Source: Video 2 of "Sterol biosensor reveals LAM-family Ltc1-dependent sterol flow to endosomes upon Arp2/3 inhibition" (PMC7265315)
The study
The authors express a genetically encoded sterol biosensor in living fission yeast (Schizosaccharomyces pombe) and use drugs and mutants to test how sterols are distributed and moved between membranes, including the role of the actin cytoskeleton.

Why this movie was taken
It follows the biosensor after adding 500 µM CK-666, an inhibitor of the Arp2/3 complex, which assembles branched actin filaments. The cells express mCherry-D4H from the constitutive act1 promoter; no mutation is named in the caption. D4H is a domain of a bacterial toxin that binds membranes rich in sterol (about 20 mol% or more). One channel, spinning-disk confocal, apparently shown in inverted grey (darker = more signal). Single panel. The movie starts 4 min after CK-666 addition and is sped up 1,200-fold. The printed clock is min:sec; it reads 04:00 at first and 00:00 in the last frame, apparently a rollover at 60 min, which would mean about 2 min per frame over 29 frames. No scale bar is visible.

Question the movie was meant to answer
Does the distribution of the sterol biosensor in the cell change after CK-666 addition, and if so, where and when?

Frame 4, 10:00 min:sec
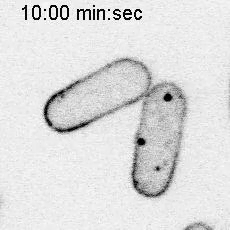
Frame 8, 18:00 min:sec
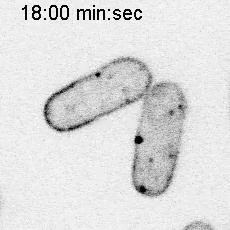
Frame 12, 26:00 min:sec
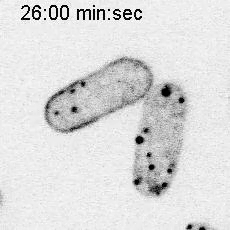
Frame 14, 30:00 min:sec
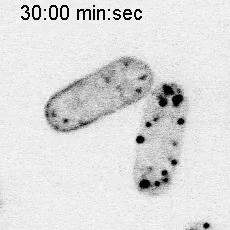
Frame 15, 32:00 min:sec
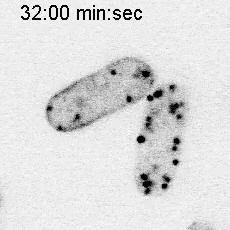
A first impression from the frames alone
The one sterol-rich body that never leaves its place sits almost exactly at the cell's equator. Seen: a round, strong D4H body is absent at 8 min, present at full strength at 10 min, and stays in place to 60 min. Smaller bodies come and go beside it. Measured by eye between the two poles, it lies close to the cell's midpoint, which earlier notes did not remark on. Its apparent size hardly changes while the rest of the internal pool grows, although display saturation could hide growth. Established: in interphase fission yeast the medial cortex carries specialised protein nodes, the nucleus is held near mid-cell, and cortical ER lies under the membrane. Inference: the body may be docked at a medial cortical domain or at an ER-plasma membrane contact, or wedged between nucleus and cortex. It could be a sterol sink that fills early and then exchanges little.

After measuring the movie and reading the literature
One sterol-rich body stayed put near mid-cell
In one of two fission yeast cells treated with a drug that blocks branched actin, one bright sterol-rich body appeared at the cell side near the middle and stayed for 50 minutes while almost all others moved, but one example cannot show that the middle of the cell is special.

What cannot be settled comes first: there is 1 such body, in 1 of 2 treated cells, with no marker and one plane. Cause and equatorial preference are therefore untested, and the wash-out movie speaks against the preference, since the 8-12 min stays in its two main cells lie near poles.

The observation itself holds. Blocking branched actin empties the fission yeast plasma membrane of accessible sterol and fills internal compartments, which the source paper identifies as Syb1-positive endosomes. One such body is absent at 8 min, at full display strength at 10 min, and present in all 26 remaining frames. It is the one dark spot in the temporal-minimum image, and its centre varies by about 1 px. Other bodies in the same cell are refound at the same place in the next frame in only 42 of 275 cases. With one missed frame allowed, this body spans 26 frames and the next longest site in the cell 9. One other site, nearer a pole, is filled in 90% of late frames, but less steadily.

Two details refine the first reading. The centre lies about 3 px inside the membrane line at 10 min and on it by 12 min, which looks like arrival at the cortex but rests on a single frame. Later the cell edge moves inward and the body moves with it, so this is not a camera fault. Its steady size says little, because the core is saturated throughout.

The position is 0.50-0.56 of the cell length, depending on the outline. A body placed at random lies within 5% of mid-length about one time in ten.

The simplest account is an ordinary sterol-rich endosome resting against the cortex, perhaps wedged beside the nucleus. Confinement alone is not enough, because other mid-zone bodies are refound only 10 of 76 times. Capture at an ER-plasma membrane contact is possible, since Ltc1 forms cortical puncta. A membrane invagination is possible too; these were 4% of the compartments found by electron microscopy. Replacement of one body by another within 2 min is also not excluded.

The paper counts and identifies the dots but does not score how long or where any one stays. The nearest other paper opened shows the same sterol movement in budding yeast, without such a body in the passages read. What is left as new is a real single case, of modest interest. Residence time and axial position in many cells would decide it.

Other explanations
1. Specific docking at an ER-plasma membrane contact or Ltc1 site. For: on the membrane line; Ltc1 puncta are cortical. Against: no marker here; loss of scs2/scs22 still gives internal dots, though residence was not tested and residual contacts exist. About 15%.
2. Plasma membrane invagination or eisosome-linked pocket. For: would be immobile and on the membrane; 4% of CLEM compartments were invaginations. Against: frame 4 centre is about 3 px inside; Pil1 and D4H do not colocalise in wild type. About 12%.
3. Docking at medial cortical nodes. Against: 1 body in 1 of 2 cells, none in V3, V3 stays are polar, and a uniformly placed body lies within 5% of mid-length about 10% of the time. About 4%.
4. Successive bodies passing through the spot. Against: most other lateral pixels tested are occupied in 0-29% of frames (the 90% site excepted), so 26 of 26 is not chance. A capturing site, or swaps within 2 min, are not excluded. About 6%.
5. Debris or camera fault. Against: moves with the cell edge. About 3%.

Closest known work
PMC7265315 (opened, source): nearest. Same dots after CK-666, some cortical. Left as new: one body's 50 min stay near mid-cell.
PMC12705765 (passages opened): budding yeast; CK-666 causes Lam2/4-dependent D4H internalisation; foci near ER after another drug. No stationary equatorial body in passages read.
PMC10746211 (passages opened): Candida D4H puncta typically at the cortex; no Arp2/3 drug and no stationary body in passages read.
Search-result openings only: PMC3956294, PMC3547912 (medial cortical nodes), PMC3322162 (immobile eisosome domains, budding yeast); no sterol body there.

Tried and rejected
Camera or splice artefact: rejected (absent in frames 1-3, moves with the cell). Chance succession: rejected as pure chance. Growth over time: not testable, saturated. Drift registration failed on a software argument; edges measured instead. In a check the V3 cell masks merged, so its axial fractions are discarded and V3 positions are by eye. Equatorial preference: not supported (1 of 2 cells; V3 stays polar). Earlier wording that V3 had essentially nothing comparable is corrected: it has stays of 8-12 min near poles.

